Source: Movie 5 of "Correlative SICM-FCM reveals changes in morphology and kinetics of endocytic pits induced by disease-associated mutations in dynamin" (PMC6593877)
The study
The authors combine scanning ion conductance microscopy (SICM), which maps cell surface height with a glass nanopipette without touching the cell, with fluorescence confocal microscopy. They follow single clathrin-coated pits in living cells with normal or disease-associated mutant dynamin 2, a GTPase that acts in vesicle scission.

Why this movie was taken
It is the patient-cell example for one mutation. The cell is a living human skin fibroblast from a centronuclear myopathy patient with the heterozygous dynamin 2 mutation p.R465W, at its endogenous level, transfected with clathrin light chain-GFP. Left panel: SICM surface topography in grey, lower areas darker and higher areas lighter, so a pit appears as a dark spot. Right panel: clathrin light chain-GFP (green), recorded simultaneously over the same area at the upper cell membrane. Imaging was at about 28 °C. No clock or scale bar is visible in the frames supplied; frame interval and field size are not stated for the movie.

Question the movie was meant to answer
How do the surface shape of a clathrin-coated pit and its clathrin signal change over time in a cell carrying this mutation?

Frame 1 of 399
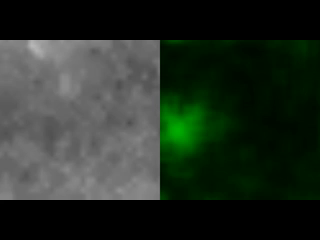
The upper membrane of this patient fibroblast is a site of clathrin-mediated endocytosis. Adaptors recruit clathrin triskelia, which assemble into a lattice as the membrane bends inward. Dynamin 2 then polymerises around the pit neck and uses GTP hydrolysis to help cut the vesicle free, after which the coat is stripped off. R465W lies in the dynamin stalk, which drives self-assembly. In other work this mutation makes dynamin polymers unusually stable, and because dynamin works as an oligomer, mutant and normal subunits probably mix in the same collars. The paired recording asks whether pit opening, closure and coat loss stay coordinated under these conditions.

At the start, clathrin is already concentrated in one strong patch near the edge of the area, with a weaker extension beside it and little signal elsewhere. The patch could be one large coat, several unresolved coats, or partly a clathrin-bearing endosome just below the membrane. The surface above it is only slightly and broadly lowered, with no sharp pit, so this clathrin may be flat, shallow or already closed over. Elsewhere the membrane has several small depressions without matching clathrin; these could be caveolae, uncoated pits or ordinary roughness. One frame cannot show whether the mutation has altered any step.

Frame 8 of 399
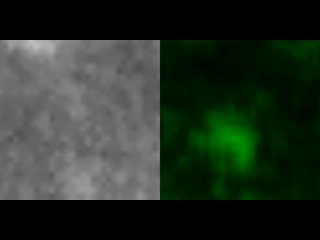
Clathrin in this patch is being relocated or replaced faster than the membrane above it is remodelled. The patch shifts inward slightly at first, then its centre appears well inside the area, dimmer and hook-shaped, leaving little signal at its original site. The raised membrane ridge stays near its starting place, so drift of the whole cell is unlikely to explain the shift.

A pit tethered by adaptors and cortical actin would usually stay in place, so this favours the earlier possibility of a mobile clathrin-bearing endosome or carrier just below the membrane, perhaps on microtubules. Alternatively, one coat dispersed or left the focal layer while another strengthened nearby; slow scanning could also distort a moving object into a hook.

No distinct, lasting depression forms beneath the relocated signal, and small pits elsewhere change from scan to scan. The dimming therefore cannot be read as scission or uncoating, nor linked to R465W.

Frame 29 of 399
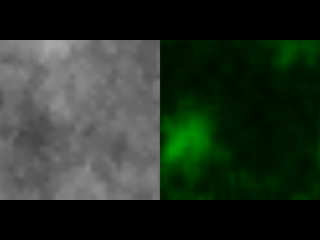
Membrane shape and clathrin now change at the same sites, but not in step. The central clathrin patch lasts one more scan, with a small depression appearing close to it, and is gone by the next. The depression outlasts the clathrin slightly before fading. This could be a coat dispersing before its pit closed, or a pit that flattened without releasing a vesicle; a clathrin-bearing structure sinking out of focus is also possible.

Meanwhile, the membrane toward the side sinks into a broad, lasting depression while the clathrin already there is still weak. That clathrin brightens by almost half only afterward, as the depression begins to soften. A small or partial coat, or actin, may have started the bending, with clathrin then added, although the breadth suggests several unresolved pits or a large coated patch. Because this second patch was visible before the first vanished, replacement of one coat by another now looks likelier than the mobile endosome I favoured earlier. The new depression remains open, so scission and any R465W effect are still untested.

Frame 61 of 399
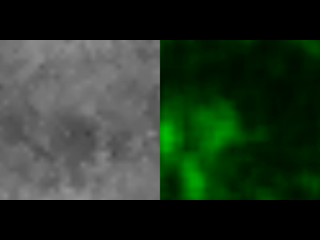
This membrane region behaves like a clathrin hotspot, where several coats probably assemble and turn over close together. The depression I called lasting in fact shallows while clathrin above it stays strong; most clathrin then dims, leaving a band at the edge. Pit closure before coat loss would give that order, but so would a pit flattening beneath a coat that later disperses.

Clathrin and the depression then return together, arguing for renewed assembly near the same site. Separate clathrin outside the hotspot largely holds its place through the dip, so whole-cell drift is an unlikely cause of it. In the last scan, however, the patch and its depression jump inward together by nearly a fifth of the field width and the separate clathrin moves the same way, so the scanned area or cell has shifted. The edge and lower patches now beside it were therefore probably brought into view rather than split from it. The inner patch still overlaps a broad depression, the edge one lies near a smaller dip, and the lower one has no clear pit. Coats at different stages of bending would explain this, though mobile endosomes beneath the membrane could contribute. Repeated pitting could reflect delayed scission with R465W, but without a normal cell or one resolved pit that remains a guess.

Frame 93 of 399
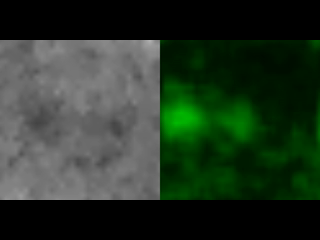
The hotspot runs through another cycle of membrane bending and flattening, and its clathrin outlasts the open depression. The inner depression first becomes deeper and more compact while the clathrin beside it strengthens, as expected if a growing coat pulls the membrane inward. The depression then shallows and is essentially gone by mid-interval, yet the inner clathrin stays strong for several more scans. This repeats the earlier order. Closure before uncoating could produce it, as could flattening under a persistent coat; R465W might prolong either state, but that is a guess without a control. The lower patch spreads, briefly strengthens and fades without a matching pit.

Later, a depression deepens near the edge patch. By the end, two clathrin patches each lie near a depression, with a similar sideways offset, perhaps imperfect alignment of the two channels. Because the edge depression and both patches have moved inward together, another shift of the scanned area or cell is likely, and the new pair may not be new coats.

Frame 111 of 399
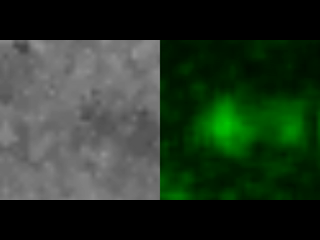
The two clathrin patches stay coupled to two open membrane depressions throughout this interval, which favours coats on the plasma membrane over endosomes passing beneath it. The inner depression broadens and deepens at first while the other stays open; both look somewhat softer later, yet neither patch is lost. Clathrin is probably holding or remodelling curved membrane at both sites, with no completed closure or uncoating. Their breadth still suggests clustered pits or large coated patches.

At the end, both patches and both depressions abruptly move the same way by similar amounts. The raised corner disappears, and new clathrin and a new depression enter from the opposite side. Coats do not travel together like this, so the scanned area or the cell has shifted. This supports the drift raised last time, and some earlier relocations, losses and returns near the edge may share this cause.

Persistent coated depressions are compatible with slowed scission in R465W cells, but that remains a guess without timing or a control.

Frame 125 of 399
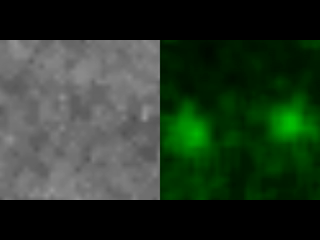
The two clathrin patches now behave independently. The inner one first broadens into two lobes, then becomes compact and ends farther out toward the opposite side, while its neighbour stays almost in place and the weak clathrin bridge between them is lost. Their widening separation means whole-cell drift cannot explain this movement, whatever it contributed earlier.

The two-lobed stage suggests turnover within a cluster, with clathrin lost from one coat and gained by an adjacent one. A clathrin-bearing endosome leaving from beneath the membrane would also fit, so I ruled that out too readily last time.

The compact depression that lay near the inner patch softens early, and no equally distinct pit follows the clathrin to its new position. The stationary patch tightens near membrane that remains broadly, shallowly lowered, more like an anchored coat. Clathrin again outlasts a clear pit, but closure, flattening and separation of coat from pit remain indistinguishable, so this still says nothing firm about scission with R465W.

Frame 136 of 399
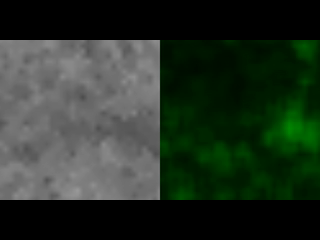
The two clathrin sites now end differently. The displaced patch disappears between one scan and the next, while its neighbour stays bright, so a general loss of focus or bleaching is unlikely. Only faint, scattered clathrin and shallow dips remain there. With no clear pit beforehand, this could be rapid uncoating after an unseen closure, a flat coat disassembling, or an endosome leaving the focal layer.

The stationary patch behaves more like a coat on the plasma membrane. A depression beside it broadens and deepens slightly as its clathrin shifts slightly outward, probably because the coat is holding the membrane inward. This site now sits at the border of the mapped area, and depressions here have lain farther toward that border than their clathrin, so part of the pit may be out of view. By the end, the clathrin is dimmer and ragged beside a depression that is still open but shallow and diffuse. That is the opposite of the earlier order, in which clathrin usually outlasted the pit. Part of a clustered coat may be dispersing without scission, although this dimming needs to persist to be convincing. An open pit that loses clathrin could reflect failed or delayed closure with R465W, but normal abortive turnover is equally possible.

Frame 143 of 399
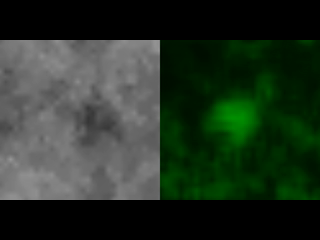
The remaining clathrin site has not been dismantled: its coat is still present or has been rebuilt, and the membrane is bent further inward. The clathrin and the depression both move from the edge to near the middle of the area by a similar amount, so a shift of the scanned area or cell is more likely than travel by the coat. The dimming and raggedness I read last time as possible coat dispersal did not last, which weakens the idea of a pit losing clathrin while open.

After the shift, the patch is first compact beside an elongated depression. Within the last few frames the clathrin spreads over a larger area and the depression becomes darker and lobed. Clathrin is probably being added to a cluster of neighbouring pits or a large coated patch, with actin perhaps helping pull the membrane in. The sideways offset between the two signals again suggests imperfect channel alignment. The membrane remains open, without visible closure. R465W could be delaying scission, but ordinary growth of a clustered site would look the same.

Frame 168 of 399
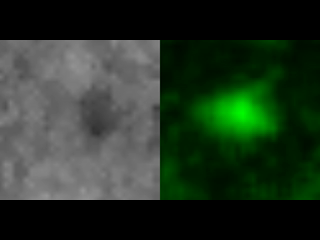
Clathrin keeps accumulating at this one site while the membrane beneath it stays open. The clathrin signal rises over successive scans, most of the gain coming in the first half, and its centre stays nearly in place. Faint clathrin elsewhere does not brighten with it, so local recruitment is more likely than a general focus change. This supports the coat growth I proposed last time.

The depression does not deepen in step: it changes outline from scan to scan, looks shallower and more diffuse midway, and ends as a compact, rounder pit still beside the clathrin peak. The extra clathrin is therefore probably going into neighbouring coats or a broad flat lattice around the pit, as well as any curved coat. The final compaction could mean one pit dominating the cluster or an opening beginning to narrow, but it needs to persist. A long-lived open pit that keeps gaining clathrin would fit dynamin failing to complete scission with R465W, though a normal clathrin plaque could do the same.

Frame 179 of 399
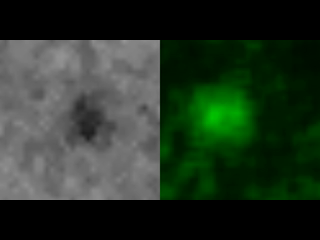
The membrane pit widens and deepens as the clathrin site stops growing and finally begins to lose coat. Clathrin's peak dims progressively, but at first the signal only spreads over a larger area with little net loss; about a quarter is gone by the end, when it has retreated from one side to leave a weaker, two-lobed patch. Faint clathrin elsewhere does not dim noticeably, so bleaching or general defocus is a less likely explanation. The depression broadens and becomes lobed as it deepens, and ends with its darkest core of the interval inside a shallower rim. The compaction I noted last time therefore did not lead to closure.

Clathrin is probably spreading into, then leaving, the flat or neighbouring parts of the cluster while a more curved part remains, with membrane bending now possibly driven by actin or by rearrangement of the existing lattice. A deepening coat dropping partly below the focal layer could also contribute to the dimming. Both signals drift the same way, clathrin somewhat farther, consistent with uneven loss plus a small shift. A deep pit that stays open while losing clathrin could reflect stalled scission with R465W, but normal cluster remodelling fits too.

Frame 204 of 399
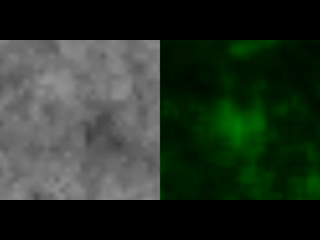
The cell closes or flattens this pit while its coat is still strong, and most of the clathrin goes afterward. The pit first shrinks, darkens again into a compact wedge, then becomes a faint hollow and disappears for about three scans. Clathrin stays bright, becomes more compact and strengthens by about a third once the opening is gone. The coat loss I inferred last time was therefore temporary. Retention after the opening vanishes is the order expected if the pit closes before uncoating, and no obvious raised membrane cap accompanies it; flattening beneath an intact coat would look the same.

Clathrin then falls by more than half in a single scan, to a weak, ragged patch, just as a shallow depression returns. Clathrin near the margin brightens, so general defocus is unlikely. This could be uncoating after scission with a neighbouring pit opening, or a pit that closed without being cut free and reopened. Reopening alone would not point to R465W: it follows more than a tenth of closures in normal COS-7 cells, and dynamin 2 knockdown made it rarer (PMC5953504). The depression and clathrin loss must persist to tell.

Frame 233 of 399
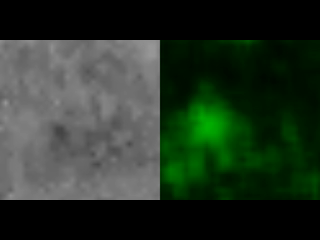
The clathrin site partly rebuilds its coat and goes through another cycle of bending and flattening. The returning depression persists, broadens and becomes deepest early on, just as the ragged clathrin gathers into a compact, brighter patch. Coat assembly probably drives or stabilises this bending. The membrane then gradually shallows over successive scans while clathrin holds a moderate level, about half of that before the earlier drop, so flattening does not result from coat loss. Only in the last scan does clathrin become clearly brighter and wider than at the start.

By the end, the single hollow has given way to one small pit and scattered shallow dips, with extra clathrin patches to one side. This favours a cluster or broad lattice that keeps starting neighbouring pits. Both signals slide the same way by roughly similar amounts, so their movement is probably drift.

The coat loss I noted last time was partly made good, so it cannot be taken as completed uncoating after scission. Clathrin retained above a disappearing opening could mean closure without release with R465W, but plaque remodelling fits equally well.

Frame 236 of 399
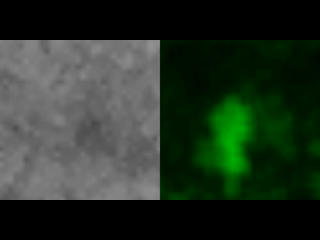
The clathrin site keeps its coat but redistributes it, while the membrane sinks again into a broader, shallow hollow. The change falls between two successive scans, in which the main clathrin patch and the strongest depression both shift the same way by roughly similar amounts, so drift of the cell or scanned area probably accounts for most of the displacement. It cannot account for the change in shape: the compact patch becomes elongated with two lobes, the lower arm brightens and the separate side patches weaken, while peak clathrin stays about the same.

Clathrin is probably exchanging between neighbouring coats or parts of one lattice, with little sign of wholesale uncoating. The small pit and scattered dips give way to one diffuse hollow, so the flattening in my last note was not the end of bending here. No closure is resolved. Repeated bending without release could reflect impaired scission with R465W, but a normal clathrin plaque, or distortion by movement during a scan, could look similar.

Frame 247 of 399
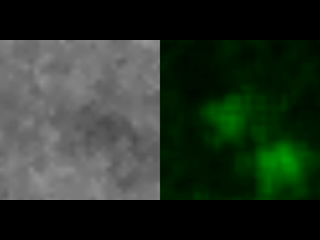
The clathrin cluster splits, and its coat is redistributed from the old site to a neighbouring one. The elongated patch first separates into two lobes. The lower lobe is then lost from its place, the upper one dims but stays nearly still, and a diffuse patch farther to the side becomes compact and bright. Because one patch strengthens as its neighbour weakens, neither drift nor a general focus change explains this. Weak clathrin was already present near the new site, so local recruitment is likely, although the lower lobe could have moved there as an endosome beneath the membrane. This supports the exchange between neighbouring coats I proposed last time.

The membrane stays open: its hollow briefly has a small dark core, then broadens and extends toward the strengthening patch. Bending probably follows the new coat only loosely. The upper coat is thus thinning without a resolved closure, which could mean abortive turnover or stalled scission with R465W; the frames cannot separate them.

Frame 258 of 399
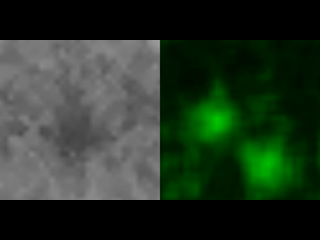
The clathrin cluster is now reinforcing both coats, so the exchange I described last time has given way to gain at both sites. The upper patch, which I called thinning, stays weak and lobed at first, then gathers into a compact focus about as bright as its neighbour. The lower patch brightens earlier, then widens and becomes notched. Clathrin recruitment is the likeliest cause, although a small focus change could contribute because faint signal nearby also rises late on.

The membrane stays open. Its diffuse hollow tightens into a small, dark pit before the upper coat peaks, then broadens again. Both patches slide the same way, probably through drift, but the hollow moves farther, retreating from the lower patch and toward the upper one. Bending therefore probably follows the recovering upper coat, while the lower clathrin could be flat, already closed over or endosomal.

Neither coat shows clear closure or uncoating. Recovery without release could reflect slow scission with R465W, but a normal plaque could do the same.

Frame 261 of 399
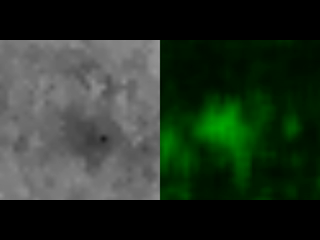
The cell rapidly loses most clathrin from the lower of its two coats while the upper one largely survives. Only a faint tail remains, running from the upper patch toward the lower site. The upper patch dims slightly and broadens but barely moves, and clathrin near the margin brightens, so drift or general defocus is unlikely. The joint reinforcement in my last note was therefore short-lived.

Because no distinct pit lay beneath the lower coat, its loss could be uncoating of a vesicle already closed off, disassembly of a flat coat, or an endosome leaving the focal layer. Clathrin merging into the upper patch is less likely, since that patch does not brighten.

The membrane hollow stays open, shifts toward the vacated site and gains a tiny, very dark core. This could be a narrow pit opening within the cluster, but it could equally be a brief scan error and must persist to count. An open pit beside surviving clathrin is compatible with slow scission in R465W cells, but does not show it.

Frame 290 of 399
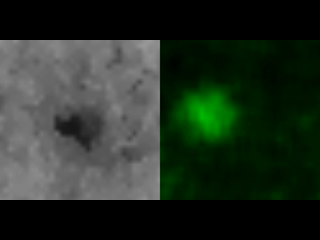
The upper coat consolidates into one compact clathrin patch, and the membrane bends deeply only after clathrin has peaked. Early on the broad hollow shallows to little more than a small dip while clathrin gathers and then brightens, so clathrin gain and open depth are again out of step. The tiny dark core from my last note does not persist in that form, so it is not evidence of a narrow pit.

After the clathrin peak, the hollow deepens over successive scans into a dark, wedge-shaped pit. The clathrin dims partway and becomes lobed, then holds at moderate strength. This order fits a largely flat lattice that bends after assembly, as reported in other cells, probably by rearranging its clathrin with help from actin. The partial dimming could be coat loss or a curving coat sinking below the focal layer.

No completed closure or uncoating is resolved: the early shallowing could be closure or flattening. Renewed deepening under a surviving coat fits impaired scission with R465W, but also an ordinary plaque.

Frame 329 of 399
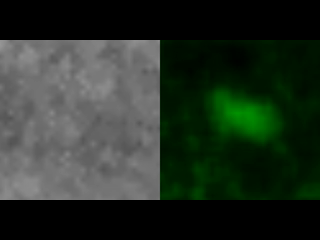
The cell holds its deep pit open for many scans, then closes or flattens it while the coat is still strong. The wedge stays at its deepest for several scans, rounds up and contracts to a small dark core, then shallows into a ragged hollow and is gone by the later scans. Clathrin widens, at times shows two lobes, and is brightest just as the opening is nearly lost, so loss of the opening is not caused by coat loss.

The contraction fits a narrowing mouth, which would also look shallower as it excludes the pipette. The later broad, ragged stage fits flattening, or several pits closing unevenly, rather better. No convincing raised cap marks closure.

Over the next two scans clathrin falls by about a third, which is partial coat loss or a closed coat sinking, but not complete uncoating. The patch then shifts sideways and elongates; separate clathrin near the margin leaves the field at the same moment, so a shift of the scanned area or cell is the likeliest cause of the movement. Retained clathrin could mean closure without release with R465W, but a flattened plaque would look the same.

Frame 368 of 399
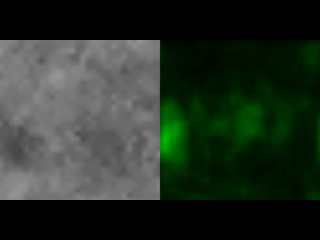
The cell dismantles most of the central coat while a neighbouring coated pit comes into view at the edge. The central membrane first sinks again, from a small dark dip to a broader, wedge-shaped hollow, while clathrin is still strong. Clathrin then dims over successive scans to a weak, ragged patch, and a shallow hollow remains. Coat loss therefore follows reopening, and there is no second closure to mark scission. My last note's lost opening may thus have been flattening or closure without release, although a neighbouring pit could have opened instead.

Near the edge, a depression appears, persists, and ends dark beside a bright patch. Clathrin in this recording lies consistently toward that edge from its pit, by about a sixth of the field width, so this pit's coat would first have fallen outside the imaged area; whether bending came before clathrin cannot be told. The visible part of the patch later strengthens while its pit makes no net move inward, so some recruitment is likely. The opposite changes argue against general bleaching or defocus.

Clathrin may be exchanging between neighbours, as before, but with one coat cropped that is only a guess. Losing coat from an open hollow could reflect failed scission with R465W, or ordinary abortive turnover.

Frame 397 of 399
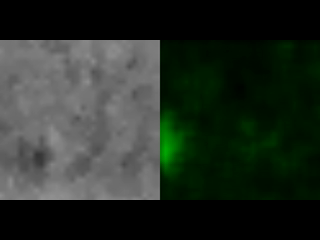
The cell finishes dismantling the central coat, while the coat near the edge goes through another round of loss and rebuilding. Central clathrin first rallies into a compact patch beside a small dark pit, so the dismantling I described last time was not yet complete. It then fades almost entirely as the membrane shallows. A broad hollow sinks there again with no clear clathrin patch beside it, before breaking into scattered shallow dips. Coat loss ahead of the final flattening suggests abortive turnover, with actin or a remnant of coat perhaps holding the membrane down, although unresolved vesicles could also have closed and uncoated within the cluster.

The edge clathrin dims while its pit is dark and compact; the pit then nearly disappears, clathrin recovers, and a deep pit reappears slightly farther inward. This fits recruitment followed by bending, perhaps in a neighbouring pit. Cropping and drift limit that reading, since much of this coat lies outside the imaged area, and a focus change could have contributed when both patches dimmed, but only the edge patch recovers. Repeated pitting could reflect impaired scission with R465W, yet ordinary hotspot turnover remains equally possible.

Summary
In clathrin-mediated endocytosis, clathrin coats stabilise membrane bending, dynamin 2 helps cut the neck, and the coat is then removed. This patient fibroblast instead showed a hotspot where clathrin and open pits were only loosely coupled. Times are frame numbers because the interval is unknown; each scan is held for three or four frames, so the movie holds 112 scans.

In frames 1–93, clathrin patches and depressions came and went near one another, partly because the field shifted (58–61 and 90–93). Two patches lay beside depressions by frame 111, then separated, and one disappeared by 129. At 140 the remaining site shifted, probably through drift; it gained clathrin until about 168, and its pit widened and deepened to 179. By 193 that opening had vanished under strong clathrin, then at 204 a shallow depression returned as clathrin fell by more than half. The coat partly rebuilt by 233, split into two patches by 247, and lost the lower one by 261. A deep pit formed by 290, stayed open past 311 and was nearly gone by 318 while clathrin persisted. The pit reopened before central clathrin faded (340–386), as an edge coat and pit cycled nearby.

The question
The movie answers this partly. A coat gathered, its pit widened and stayed open, and in the end the clathrin broke up without a resolved scission; the authors' caption likewise describes nucleation, widening and disintegration. Before that, the opening vanished under a persistent coat twice (186–200 and 311–329), then a depression returned in the same area (204 and 333–347). Clathrin finally fell while a hollow stayed open (347–375). Closure followed by lasting coat loss was never clearly resolved.

This fits delayed or failed scission with R465W, but flattening, neighbouring pits or an ordinary clathrin plaque fit too. In the companion healthy-fibroblast movie a coated pit opened and was lost within about eight scans, whereas this hotspot held depressions for runs of about 15 and 22 scans; without frame intervals this is suggestive only, and several pits may be involved. Other work disagrees on whether R465W fibroblasts take up less transferrin (normal in PMC3214065, reduced in PMC5801507). A steady misalignment of about a sixth of the field width between channels can be allowed for, but broad signals and field shifts prevent following one pit securely.

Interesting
First, clathrin amount does not set pit depth. Clathrin peaked before the pit deepened (268–290), clathrin strengthened with no pit open (193–200), and a hollow sank again after its clathrin had gone (386–390). Lattice rearrangement or actin could drive bending. I am fairly sure of the mismatch, but not of its cause. Acute Arp2/3 inhibition and correlative platinum-replica electron microscopy would test this.

Second, one patch strengthened as its neighbour weakened (236–247). Neighbouring coats may share a limited local supply of clathrin or adaptors. I am moderately sure of the opposite changes, but exchange is a guess, and a similar pairing late on (347–368) is weaker because the edge coat was cropped. Photoconvertible clathrin and super-resolution imaging could distinguish exchange from independent turnover or endosomes.

Third, depressions returned where openings had vanished (204 and 333–347), possibly through closure without release. Confidence is low, since flattening or a new pit could explain it. Reopening also follows more than a tenth of closures in normal COS-7 cells and became rarer after dynamin 2 knockdown (PMC5953504), so it is not by itself a sign of faulty dynamin. Pulsed-pH imaging of pHluorin-tagged transferrin receptor would show whether pits seal; tagged dynamin 2 and gene-corrected patient cells would test whether R465W is responsible.

